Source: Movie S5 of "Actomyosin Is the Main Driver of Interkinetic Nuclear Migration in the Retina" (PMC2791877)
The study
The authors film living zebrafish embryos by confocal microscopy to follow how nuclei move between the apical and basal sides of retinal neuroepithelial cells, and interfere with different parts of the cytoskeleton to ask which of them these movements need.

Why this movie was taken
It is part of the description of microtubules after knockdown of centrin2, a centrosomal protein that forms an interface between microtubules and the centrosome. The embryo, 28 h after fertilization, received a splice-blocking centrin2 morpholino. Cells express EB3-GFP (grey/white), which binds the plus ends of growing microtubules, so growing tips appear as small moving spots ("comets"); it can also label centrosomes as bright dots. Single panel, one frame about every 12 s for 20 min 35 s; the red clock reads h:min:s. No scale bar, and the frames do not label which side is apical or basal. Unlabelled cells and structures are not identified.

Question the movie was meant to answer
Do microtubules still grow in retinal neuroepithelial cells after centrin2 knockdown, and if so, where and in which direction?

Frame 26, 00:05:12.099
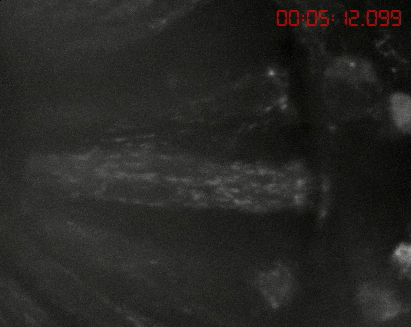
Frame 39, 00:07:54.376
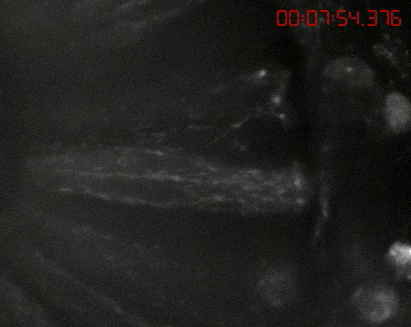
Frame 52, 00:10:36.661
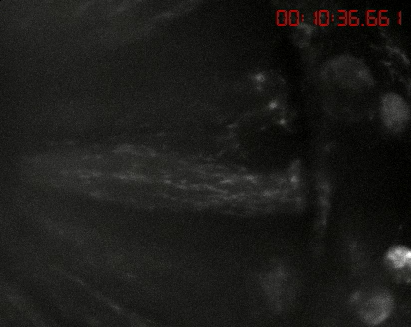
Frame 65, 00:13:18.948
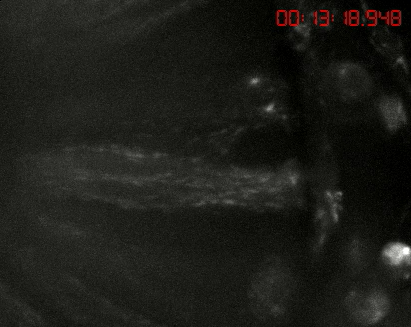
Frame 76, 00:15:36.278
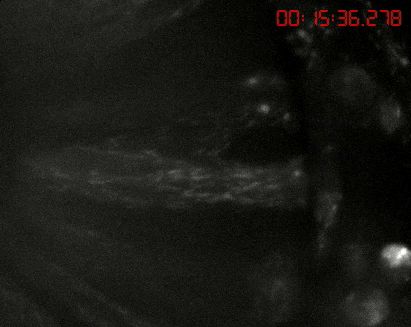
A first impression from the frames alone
Two bright EB3 foci separate, hold their spacing, shift basally and brighten relative to their surroundings, then loosen without a visible division. Frames: one cluster becomes two foci by about frame 26. They keep a roughly constant spacing, similar to that between the two foci of the compact profile at the start. They stand out most in about frames 54-66, and the upper one fades and the main one loosens after about frame 93. A third focus stays at the border. Inference: these could be duplicated centrosomes on either side of an unlabelled late-G2 or prophase nucleus, centrosomes of two cells, or apical detachment caused by the knockdown. Detachment without mitosis would be the notable case, because centrin2 links microtubules to the centrosome.

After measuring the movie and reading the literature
Paired centrosomes leave the surface, probably before division
In one pair of bright microtubule-organising spots in this centrin2-knockdown retina, the spots separate, move about 5-6 micrometres inward and later dim without a division being filmed; similar pairs in a movie without the knockdown went on to form spindles, so ordinary preparation for division is the likeliest but unproven reading.

The tests that would settle this are missing: no membrane, centriole or chromatin label, no frames beyond 20 min, and no untreated EB3 mitosis for comparison. What follows rests on one pair of foci in one film.

Retinal neuroepithelial cells keep their centrosomes at the apical surface through interphase and must bring them together with the nucleus to divide. The first reader saw two EB3 foci separate, shift basally, brighten and loosen, and asked whether centrin2 knockdown had detached them.

The displacement is real. The foci separate from about 15 to 30 pixels, roughly 5.5 um, by frame 24 and largely keep that spacing. Relative to a third focus at the border, the upper moves from 12 to 31 pixels basal and the lower from 5 to 30, the upper leading by about seven minutes. Nearby tissue does not drift with them. Brightening is clear for the lower focus only; the upper gains little raw contrast, and part of the rise in ratio comes from the border focus dimming. Display gain steps also lie at 52-55 and 76/77. Comet tracks run basally from both.

Movie S10, without morpholino but in colcemide, shows paired foci below an apical remnant that become a spindle in 3 of 3 events cropped. I chose those events because they were visible, so they show what can follow, not how often. Two match S5 in size, the third is smaller. In morphant movie S6 one group of gamma-tubulin spots sits below the apical line during mitosis, and Fig 4C shows morphants dividing. The untreated S3 cell shows no such pair by eye.

Two measurements speak against a simple premitotic reading. S5 runs 14 min or more after clear displacement without a spindle, as long as or longer than any S10 event. The upper focus fades for six minutes with no spindle signal; S10 foci also lose peak contrast, but as a bright spindle forms. Movement out of the imaged volume could explain the fading.

I favour one cell in late G2 or prophase, at about 65%. Two cells remain possible, since a fourth border spot appears late, and a knockdown effect on mitotic entry is unlikely but not excluded. Displacement itself is no evidence for knockdown-specific detachment, because it occurs without the morpholino.

The paper states that centrosomes leave the apical site only in mitosis and uses only the start of this movie. Centrosome separation and one-by-one internalisation in G2 are described in chick (PMC10609122). What remains new is a small, single-case detail.

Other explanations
1. Two neighbouring cells, one focus each (about 18%). For: a fourth spot near (277,77) from about frame 82 gives each deep focus an apical partner. Against: steady spacing and the S10 likeness, neither decisive.
2. Abnormal detachment or failed mitotic entry caused by centrin2 loss (about 9%). For: no spindle within a delay as long as any of the 3 in S10; both foci fade. Against: similar displacement occurs without morpholino (3 S10 events); morphants divide (Fig 4C). A delay specific to morphants is not excluded by n = 1.
3. Pushing by the growing dark pocket below, perhaps an unlabelled rounded cell (about 4% alone). For: it enlarges from about frame 40. Against: U, the far focus, moves first.
4. Focus change, bleaching or display scaling for the whole finding (about 2%). Gain steps are real. Movement out of the imaged volume could explain the final dimming and is not excluded; comet contrast in the bright cell also falls late, from 0.20 to 0.15. The displacement is not explained by it.
Other, about 2%.

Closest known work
Nearest, opened: PMC10609122, chick neural tube: in G2 the centrosomes separate and one (the daughter) is internalised first until it meets the nucleus. Same: separation and one leading. Differs: species, tissue, markers, no centrin2 knockdown. Left as new here: only an apparent 7 min stagger and a fade without a filmed spindle, in one morphant pair.
PMC2791877 (opened): same tissue and knockdown; centrosomes leave the apical site only in mitosis; does not describe this pair.
PMC3814721 (opened): zebrafish retina; control centrosomes apical, two seen as cells round up; a control mitosis about 30 min; no such track in the passages read.
PMC4309187 (opened): review, centrosome in the apical endfoot.
PMC3935435 (Spear and Erickson 2012): not available; known only through PMC10609122.

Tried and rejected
Automatic apical-border detection jumped by 20-30 px; B was used instead. Brightness relative to the bright cell is confounded by the gain steps; the ratio to B is partly driven by B dimming, so raw contrast is given too. Stage drift: whole-frame shifts up to 4.7 px vanish when the tissue across the gap is excluded. Kymographs were too noisy for comet speed or count. Automatic peaks in S3 mixed comets with centrosomes, so S3 is a visual check only. Corrected from the first version: S10 foci do lose peak contrast as the spindle forms; the S5 delay is at the limit of the S10 delays and no longer counted as support; event 3 is smaller than S5; S4 is not counted as a repeat. Literature searches: checks.

